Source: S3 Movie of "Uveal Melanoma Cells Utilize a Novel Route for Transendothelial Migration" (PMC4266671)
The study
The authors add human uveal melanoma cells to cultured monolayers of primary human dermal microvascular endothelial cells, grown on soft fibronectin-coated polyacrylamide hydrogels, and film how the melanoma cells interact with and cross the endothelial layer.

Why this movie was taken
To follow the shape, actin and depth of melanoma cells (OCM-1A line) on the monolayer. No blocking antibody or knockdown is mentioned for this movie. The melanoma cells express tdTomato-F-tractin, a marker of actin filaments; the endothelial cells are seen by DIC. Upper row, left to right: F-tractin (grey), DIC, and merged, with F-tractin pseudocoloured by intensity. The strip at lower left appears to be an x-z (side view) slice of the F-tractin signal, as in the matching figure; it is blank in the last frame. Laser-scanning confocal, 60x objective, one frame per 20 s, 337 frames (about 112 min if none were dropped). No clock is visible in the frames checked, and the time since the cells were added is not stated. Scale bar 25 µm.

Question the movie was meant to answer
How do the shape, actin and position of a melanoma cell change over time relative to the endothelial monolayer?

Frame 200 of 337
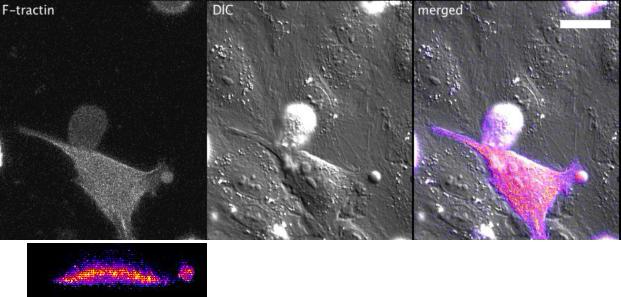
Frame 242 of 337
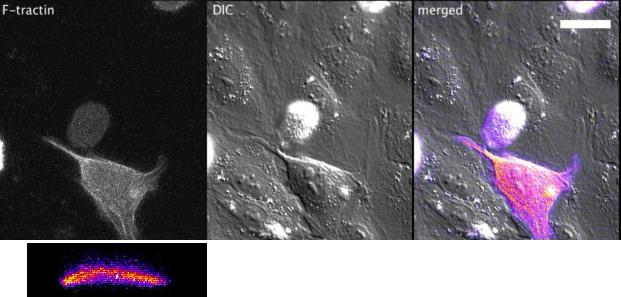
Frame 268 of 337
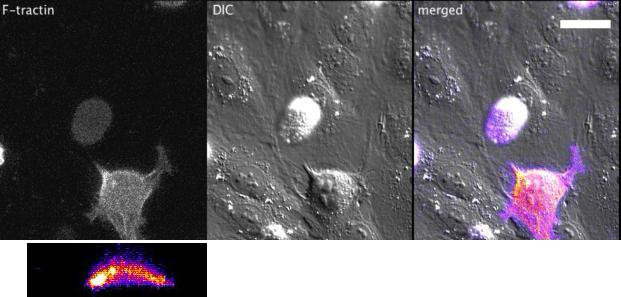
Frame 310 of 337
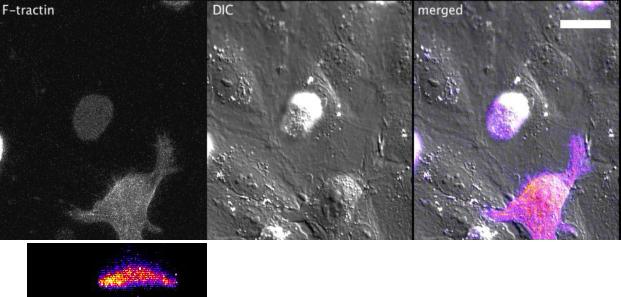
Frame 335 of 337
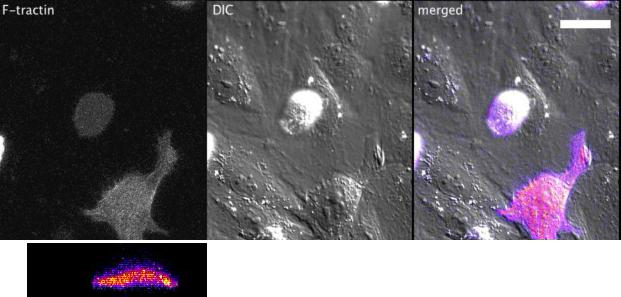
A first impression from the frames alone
An endothelial-looking border lengthens behind the retreating melanoma flank and no gap is left. Frames: as the flank pulls back, a thin DIC ridge appears along the ground it leaves and keeps reaching the melanoma corner. It is still faintly present later, with cytoplasm on both sides. Inference: if the melanoma cell lay between two endothelial cells, they re-met within minutes, so insertion would be reversible and the barrier would re-form as fast as the tumour cell withdrew. Alternatives are an intact border uncovered by a cell lying on top, a membrane tether left by the retreating corner, or a traction wrinkle in the endothelium.

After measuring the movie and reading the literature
Cell layer looks unbroken behind retreating melanoma cell
In one filmed event, a flattened melanoma cell pulled back one side and the blood-vessel-lining cells behind it looked unbroken with a thin border line showing, but that line hardly moved and may be an edge being uncovered rather than two cells meeting again, while a separate faint actin-marked thread stayed behind.

The claim needs a junction or endothelial membrane label, and this movie has neither, so whether two endothelial cells re-met cannot be decided. Everything below is one event in one cell, with no clear repeat in two other movies.

Seen: between frames 242 and 268 the melanoma cell loses its long left arm and its left flank draws back about 12 µm, vacating about 520 µm² in under nine minutes. DIC shows no open hole, and a thin ridge appears. Drift and duplicated frames do not explain it.

The details change the meaning. At the two of four heights where it could be followed, the ridge barely moves sideways while the melanoma edge moves away. It sits where the melanoma's left edge had been, beside the granular endothelial cell. It lengthens because its lower part is uncovered; the upper two-thirds fade, the bright foot persists. It leads to the lower-left part of the melanoma, not the retreating upper corner.

A second line does reach that corner: a faint F-tractin thread from the old arm-tip area, above its flanks in eight of eight windows by 1.7-3.0 grey levels in its outer part. I infer a retraction fibre; no random-line null was run. It separates from the DIC ridge by 5-7 µm lower down, but near its top the ridge also carries up to 2.3 levels of excess signal, so the two are not cleanly separate there.

For simple uncovering: six of six well-followed patches of newly exposed ground moved at most 2.6 px, while the melanoma body moved over 11 px. In S2's single cell, about half of the spread melanoma area overlaps endothelial signal, inflated by blur. Against it: two poorly followed patches moved 2.5 and 7.6 px, bright features follow the flank in one kymograph, and near endothelial patches shifted up to 4.3 px. Tracking began after exposure, so a thin lamella advancing with the flank could be missed. DIC texture does not separate thin endothelium from bare gel, so 'no gap' means no DIC-visible gap.

S2 contains no withdrawal; S1 has one partial withdrawal without a ridge.

Fig 3A of the paper shows this retraction, its text says cells release their neighbours and move beneath, and Fig 7A draws a closed monolayer; none measures closure. The nearest work shows VE-cadherin junctions resealing after tumour cells leave zebrafish brain vessels. What remains new is one unlabelled partial retreat and a thread. VE-cadherin with an endothelial membrane label, in z, through such a retreat would decide it.

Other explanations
Endothelial cells re-meet and re-form a junction (reader's reading), about 30%. For: the paper infers insertion between ECs; VE-cadherin was absent at UM-EC contacts in fixed cells (Fig 4); no open gap was seen; features moving with the flank could be a thin advancing lamella. Against: no advancing endothelial edge was resolved, exposed texture is near static, and the ridge sits at the old melanoma edge from the start. Not excluded.
Melanoma tether or retraction fibre as the DIC ridge, about 10%. For: an actin-marked thread exists nearby and the upper ridge carries up to 2.3 levels of F-tractin excess. Against: the paths diverge by 5-7 µm lower down and the middle ridge is near background. For the separate line to the upper-left corner a retraction fibre is favoured (about 85%; inferred, no membrane label).
Traction wrinkle or fold in endothelium or soft gel, about 10%. For: several near-parallel lines; upper ridge fades; a streak near the other arm moved 12.5 px. Against: coincidence with the granular cell's edge.
Drift or duplicated frames: not supported.

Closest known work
NEAREST: PMC13529746 (opened, passages): zebrafish brain vessels; VE-cadherin falls, then clusters, rings and continuous junctions return after tumour cells including A375 melanoma leave. Same: endothelium reseals once the tumour cell moves off. Differs: in vivo, complete passage, junction labelled. Left as new here: only an unlabelled, single partial retreat by a still-spread cell in culture.
PMC4266671 (source, read in full): same cell; release of EC contacts stated, closure not measured.
PMC4183660 (opened, passages): cancer-cell incorporation displaces VE-cadherin; 'It remains to be seen whether the endothelium would reform junctions as the cancer cell completes extravasation'.
PMC10605101 (opened, passages): the gap 'never closes again above the intercalated melanoma cell'; concerns a cell still inserted.
PMC5031128 (opened, passages): closure of leukocyte pores. PMC6433661 (opened, passages): fixed EM, endothelium nearly intact after transmigration.

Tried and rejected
Drift and duplicate frames. Ridge as F-tractin tether: not favoured for its middle part, but a separate thread found. Bulk endothelial advance: not seen by patch tracking, with melanoma body motion as positive control. Texture test for bare gel: not diagnostic. Border before landing (frames 1-45): rounded cells and blur cover the path, inconclusive. x-z strip: no endothelial signal, cannot order the layers. First area estimate (about 1100 µm²) discarded because the dim neighbour was merged (corrected in 22). Not run: random-line null for the thread; endothelial tracking during exposure. Corrected from the first draft: the exposed-patch count is 6 of 6 well followed plus 2 poorly followed.

